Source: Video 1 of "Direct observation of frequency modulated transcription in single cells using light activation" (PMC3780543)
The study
The authors put a steroid-responsive reporter gene into the genome of human U2-OS cells, together with a chimeric ecdysone receptor, and film RNA synthesis at that single gene in living cells to learn how steroid level relates to transcription.

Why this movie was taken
It is one of several example recordings of the integrated reporter gene in cells given 50 µM ponasterone A, the steroid ligand of the receptor. The reporter RNA carries 24 MS2 stem loops. MS2 coat protein fused to YFP (shown in grey) is made constantly, is sent to the nucleus by a localization signal, and binds these loops; where it gathers on newly made RNA at the gene, the transcription site appears as a bright spot. Single panel, widefield fluorescence, 37°C. Each frame is a maximum projection of 18 z-steps 0.5 µm apart, one frame every 15 min, clock 0 to 870 min. Scale bar 4 µm. The text says dose recordings began about 24 h after adding ligand, so 0 min is probably the start of filming, but the caption does not say so.

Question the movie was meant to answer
Is a transcription site visible in this nucleus, and how does its signal behave over time?

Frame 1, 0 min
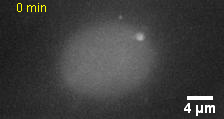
This human U2-OS cell carries a reporter gene that it transcribes under steroid control: ponasterone A binds the chimeric ecdysone receptor, and the liganded receptor occupies the reporter's promoter and helps recruit the machinery that starts RNA polymerase II. Each polymerase that copies the MS2 cassette extrudes RNA with 24 stem loops, which MS2 coat protein–YFP binds. Several nascent RNAs held at the gene therefore make a spot that grows as polymerases load and fades as finished transcripts are released. Spot brightness reports RNA still at the gene, not total RNA made. In many mammalian genes this loading comes in bursts separated by silence, and the recording can test whether saturating-type steroid keeps the gene on or still leaves it switching.

At the start of the clock the gene is probably already active: one bright spot, well above the diffuse coat protein, lies 1–2 µm inside the nuclear edge in projection, as expected if several nascent RNAs are gathered there. It is about 1 µm wide, broad for a single gene, so it may be somewhat out of focus, like the soft nuclear edge; a coat-protein aggregate lying over the nucleus is the main alternative. The even nuclear haze is unbound coat protein, perhaps with released RNA, held in by its localization signal. A much fainter speck just outside the nucleus could be an exported mRNA or an aggregate; one frame cannot tell. Ligand was probably added about a day earlier, so this is likely not first induction.

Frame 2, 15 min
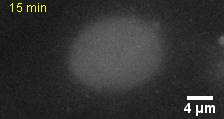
The reporter gene has probably stopped loading polymerases, or nearly so, even though the high ligand dose is still present. The bright spot is gone from this nucleus; if it was nascent RNA, those transcripts have left the gene without being replaced. In other mammalian genes, elongation and release often take minutes, so a gene that stops initiating could clear within this 15 min gap; when it switched off inside the gap cannot be read. A barely visible patch at the nuclear margin, on the side that held the spot and about a tenth as bright, might be a few remaining transcripts, a released RNA or a small cytoplasmic body. Loss of focus is a less likely explanation, because the nuclear edge is sharper than before.

A spot at least as large and bright as the first one now sits at the field's edge, well outside this nucleus and beside a faint haze. It may be a neighbouring cell's site or a cytoplasmic aggregate or debris, so brightness alone does not identify this gene. If the first spot was such a body passing over the nucleus, its loss would say nothing about transcription. The nucleus has shifted by 1–2 µm, and its coat protein haze is somewhat dimmer, perhaps from bleaching, but not enough to hide so strong a spot.

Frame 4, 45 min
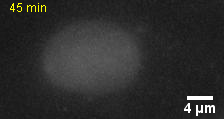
The reporter gene stays silent, or close to it: no transcription site appears in this nucleus at 30 or 45 min, so the spotless period now spans at least 30 min of saturating-type steroid. If nascent RNAs remain at the gene for only minutes, as at many mammalian genes, this is too long to be just the last transcripts finishing. More likely the promoter has entered an inactive state, where starting again probably waits on a slow step such as chromatin opening or cofactor assembly rather than on ligand. A short burst between samples, or one or two RNAs lost in the haze, could still be missed.

The faint patch near the nuclear margin now lies about 1 µm outside the nucleus, which weakens the idea that it was leftover transcripts at the gene. The nucleus has shifted by roughly 4 µm, from cell or stage movement. Its coat protein haze is nearly a fifth dimmer than at 15 min, consistent with bleaching, while its edge stays equally sharp, so defocus does not explain the missing site.

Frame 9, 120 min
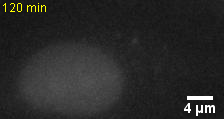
The reporter gene stays silent: no transcription site appears in this nucleus at any sample through 120 min, stretching the spotless period to at least 105 min despite the high ligand dose. In other systems, nuclear receptors exchange on chromatin in seconds to minutes, so simple receptor unbinding would not explain so long a gap. A slower step, such as promoter chromatin closing or loss of cofactors, probably holds the gene off. Weak or very brief activity could still be missed, since the coat protein haze has dimmed a little further, probably from bleaching.

At 75 min a bright, irregular patch appeared about 6 µm outside the nucleus and was gone 15 min later. This gene cannot have made it as a transcription site; a passing aggregate or debris is likelier. A faint speck repeatedly seen beside the nucleus roughly follows it as it moves, which favours a cytoplasmic aggregate or vesicle over a freely diffusing mRNA.

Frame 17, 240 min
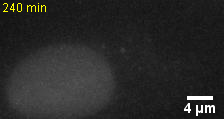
The reporter gene stays off: no sample from 120 to 240 min shows a transcription site in this nucleus. With the earlier samples, silence now extends to about 225 min, far longer than the minutes nascent transcripts typically need to finish and leave. If the bright spot at 0 min was this gene, the cell can transcribe it, and the inactive state is probably reversible and local to the promoter, such as closed chromatin or a missing cofactor. Loss of active receptor is possible but cannot be tested here. Brief bursts between samples remain possible, and the nucleus at times drifts partly out of the field, hiding a sliver of it.

The coat protein haze is nearly steady, so the cell still keeps its detector in the nucleus. At 240 min, tiny specks within it are near noise level and could be single RNAs, but none resembles the original site. The speck outside still accompanies the nucleus about 3–4 µm from its edge, further favouring a cytoplasmic aggregate or vesicle.

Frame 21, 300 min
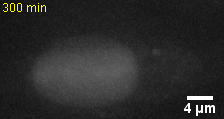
The reporter gene stays off through another hour of high ligand: no sample from 240 to 300 min shows a transcription site, so the observed silence now lasts about 285 min. By 285–300 min the whole nucleus lies within the field, so an active gene hidden beyond its border no longer explains the missing spot. A long-lived but possibly reversible promoter state remains the best guess, though these images cannot separate closed chromatin from loss of cofactors or active receptor.

The nucleus moves about 3–4 µm, and from 285 min its coat protein haze brightens along a central ridge while its margins soften. Probably the nucleus is thickening or tilting, as when the cell's grip and cytoskeletal tension change, so more coat protein lies in the light path; defocus may contribute. This broad ridge is not nascent RNA gathered at one gene, but it makes weak activity harder to detect. The outside speck again moves with the nucleus.

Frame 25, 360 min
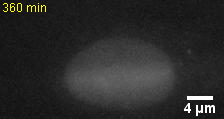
The reporter gene remains silent: no compact transcription site appears in this nucleus at any sample from 300 to 360 min, so the observed off period now lasts about 345 min under high ligand. The nuclear edge is crisper by 360 min, so defocus is less able to explain the missing spot, although weak activity could still hide in the haze. A slow promoter-level block still fits best, but the images cannot identify it.

The coat protein ridge persists for over an hour and, by 360 min, lies along one flank of the nucleus, leaving the opposite flank dimmer. Meanwhile a faint tongue of cytoplasm reaching about 8 µm beyond one pole, in line with the ridge, is brightest at 315–330 min and fades by 360 min. Cytoplasm and nucleus changing together suggest that the cell body is bunching or thickening along this axis, probably under cytoskeletal force, rather than defocus alone. The nucleus moves about 5 µm, mostly after 315 min, and the outside speck travels with it, as expected for a structure in the same cell or for shared stage drift.

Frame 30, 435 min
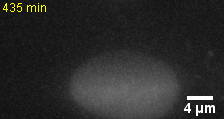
The reporter gene stays silent: no transcription site appears in this nucleus at any sample from 360 to 435 min, so the observed off period reaches about 420 min under high ligand. If the 0 min spot was this gene, one active sample followed by seven hours without a site suggests that steroid permits transcription here but does not keep it on, probably because the promoter rarely leaves a slow inactive state. Faint grains in the nucleus at 375 min do not persist and are near noise. From 420 min one nuclear margin drops out of the field, so a site there could be missed.

The coat protein haze over the whole nucleus brightens by about a tenth, probably because new coat protein enters faster than it is lost or bleached, so the detector is not running out. Its ridge broadens from 375 to 405 min, then favours one flank again by 435 min, consistent with changing nuclear thickness or tilt. The nucleus moves nearly 3 µm while the outside speck draws away from it, its gap roughly doubling to 5–6 µm. Shared stage drift therefore cannot explain all its motion; it is probably a vesicle or aggregate carried separately in the cytoplasm.

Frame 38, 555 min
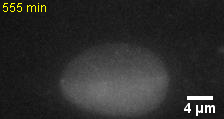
The reporter gene shows no clear transcription site in the samples from 435 to 540 min, so the observed off period now lasts about 525 min under high ligand. At 555 min a tiny brighter point appears at one pole of the nucleus, the pole opposite the side that held the 0 min spot. Because the nucleus has turned only slightly in its long axis since then, this is probably not the same gene, unless the nucleus rolled or the first spot was something else. A single RNA, an aggregate lying at the nuclear edge, or the end of the bright band would also explain it. If it is a site, later samples should show it persist or grow. The whole nucleus is back in the field by 540–555 min.

The coat protein band now has a fairly sharp border running nearly pole to pole, which favours a nuclear fold or step in thickness over defocus. The outside speck ends about 8 µm from the nucleus, up from 5 µm, further supporting independent movement in the cytoplasm.

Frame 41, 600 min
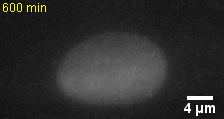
The reporter gene remains silent: no sample from 570 to 600 min shows a clear transcription site, so the observed off period reaches about 585 min under high ligand. The tiny point at the nuclear pole at 555 min is gone by 570 min and does not return, so it gives no support for sustained reactivation; a single RNA, a small body at the nuclear edge or a very brief, weak burst could each explain it. Two or three faint grains inside the nucleus at 570 min are equally transient, possibly released RNAs but close to noise. The promoter is probably still held in its slow inactive state.

The nucleus moves about 2 µm and rotates slightly, while the border of its coat protein band becomes more gradual, as if a fold or thickness step is relaxing. The nuclear edge stays about as sharp as before, so defocus is a poor explanation for the missing site. The cytoplasmic speck lies about 6 µm from the nucleus at 570 min, then is no longer visible, having probably left the field or the imaged depth.

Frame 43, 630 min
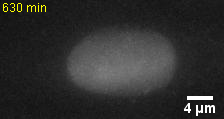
The reporter gene stays silent: no compact transcription site appears in this nucleus at 615 or 630 min, so the observed off period reaches about 615 min under high ligand. At 630 min the coat protein haze is slightly brighter in a broad patch toward one pole, but this patch is diffuse and grades into the bright band, unlike the tight spot at the start. It is more likely extra nuclear thickness than nascent RNA gathered at the gene, though a few RNAs could hide within it. The promoter is probably still in its slow inactive state; these two samples add duration but do not identify the block.

The nucleus moves about 2 µm and looks slightly narrower across its short axis, while the coat protein band shifts from one flank toward the middle. This fits continued tilting or reshaping by the cytoskeleton, although the soft margins make the change in width uncertain.

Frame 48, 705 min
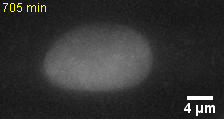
The reporter gene stays silent: no compact transcription site appears in this nucleus at any sample from 645 to 705 min, so the observed off period reaches about 690 min under high ligand. The patch suspected at 630 min merges into the broad coat protein band and never tightens into a spot, which supports extra nuclear thickness over nascent RNA. At 705 min a tiny point stands just above the haze near one pole. It could be one or a few RNAs, released or at the gene, but it is no stronger than earlier transient grains, so only persistence or growth would suggest reactivation.

The coat protein haze holds roughly steady, so the cell still has its detector. The nucleus moves about 3.5 µm, mainly in the first and last 15 min, and the bright band spreads along its lower flank as that edge sharpens, probably through continued cytoskeletal tilting or reshaping.

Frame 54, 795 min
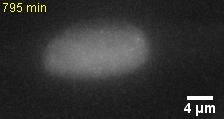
The reporter gene has switched on, after roughly 690 min without a clear site, and fired a burst that is now nearly over. A compact site appears at 720 min about 3 µm inside one pole, peaks at 735 min, falls to about half by 750 min and dims further through 780 min to faint points at 795 min, as if polymerases loaded faster than RNAs left and initiation then waned. The tiny point at 705 min lies in the same place, so it was probably the first few transcripts rather than noise. The site also lies within about 1 µm of where the 0 min spot sat relative to the nuclear axes, which strengthens the view that both are this gene.

Activity under unchanged ligand shows that the long silence was reversible and not permanent loss of receptor or detector; a slow, probably random promoter step still fits best. The slightly doubled peak could be sister gene copies or an RNA just leaving. At 750 and 765 min a separate point near the nuclear edge, clearly above noise and about as bright as the fading site, is probably a released transcript; if it is one RNA, the peak held roughly five.

By 795 min the nucleus is narrower and softer-edged, probably from tilting, reshaping or defocus, which may exaggerate the final dimming.

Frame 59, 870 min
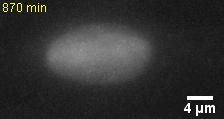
The reporter gene falls silent again: the faint points left at 795 min are gone by 810 min, and no compact site appears through 870 min, so the last nascent RNAs have probably left without being replaced. A faint point at the gene's expected position at 825 min, gone by 840 min, could be a released RNA, a last weak initiation or noise. Other grains are equally transient.

Across this recording, the gene was clearly active from 720 to about 780 min, with weak traces just before and after, and was probably active at 0 min, when a broader bright spot lay at a matching position in the nucleus. High steroid therefore did not hold it on. This fits a promoter that opens rarely and closes again, though one cell cannot show whether ligand sets how often.

The nucleus narrows to about 7 µm by 825 min, then widens to about 9 µm while its length barely changes. Its coat protein haze is brightest when narrowest, yet its total changes by only about a tenth, which favours rolling or reshaping over loss of volume. Soft edges could still hide weak activity.

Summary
In this U2-OS cell, ponasterone A-bound ecdysone receptor permits transcription of one integrated reporter gene. Polymerases copying the gene extrude RNA stem loops that gather MS2 coat protein–YFP, so the spot reports RNA still held at the gene. Unbound coat protein fills the nucleus as haze.

The gene was probably active at 0 min, when one bright but broad spot lay inside the nuclear edge, and it was silent by 15 min. No clear site appeared for roughly 690 min. A faint point at 705 min became a compact site at 720 min, peaked at 735 min, fell to about half by 750 min, left faint points at 795 min and was gone by 810 min. No compact site returned by 870 min.

If nascent RNAs leave within minutes, as at many mammalian genes, silence this long means initiation had stopped. At another steroid-responsive gene, mean pauses between bursts shortened from 184 to 26 min as hormone rose (PMC5825209), so this gap is long. Because ligand was presumably constant, a slow, reversible promoter step, perhaps chromatin opening or cofactor assembly, probably times the bursts. The movie does not identify that step.

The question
Yes, a transcription site is visible, but only intermittently. It is unmistakable from 720 to 765 min and fading at 780 min, and probable at 0 min. The 0 min spot is brighter and about twice as wide as the later site, and bright bodies also appear outside this nucleus at 15 and 75 min, so an aggregate is possible; its matching position in the nucleus favours the gene. The signal therefore switches between rare active periods and long silence, even at 50 µM ligand.

The movie answers the question clearly for strong activity, but partly for detailed timing. Bursts between the 15 min samples, or a few RNAs within the haze, could be missed, and part of the nucleus sometimes left the field. The first burst's start was not recorded. One cell at one dose cannot show how steroid level changes bursting.

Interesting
1. The spots at 0 and 735 min lie within about 1 µm of each other relative to the nuclear axes, although nearly 12 h apart. The gene may hold a stable position while the nucleus moves and changes shape. The later site is about 3 µm inside the edge in projection, so these images give no support for a peripheral, repressed location, although depth is hidden. Confidence is moderate. Labelling the locus and lamina in 3D would test both.

2. The nucleus narrowed to about 7 µm by 825 min, then widened to about 9 µm with little change in length, while a band of brighter coat protein shifted within it. Cytoplasm beyond one pole brightened when the band first sharpened. Rolling or cytoskeletal reshaping is moderately likely. Total nuclear coat protein signal also rose by about two-thirds from 90 to 870 min, so synthesis or import probably outpaced loss and bleaching. Volume imaging with a lamin marker and actomyosin inhibition would separate these, and show whether shape affects bursting.

3. The site looked slightly doubled at its peak, and separate points about as bright as the fading site appeared at 750 and 765 min. These could be replicated sister copies and RNAs that have left; if each such point is one RNA, the peak held about five. Confidence is low. Faster imaging with a DNA locus tag, an S-phase marker and single-RNA calibration would distinguish them.

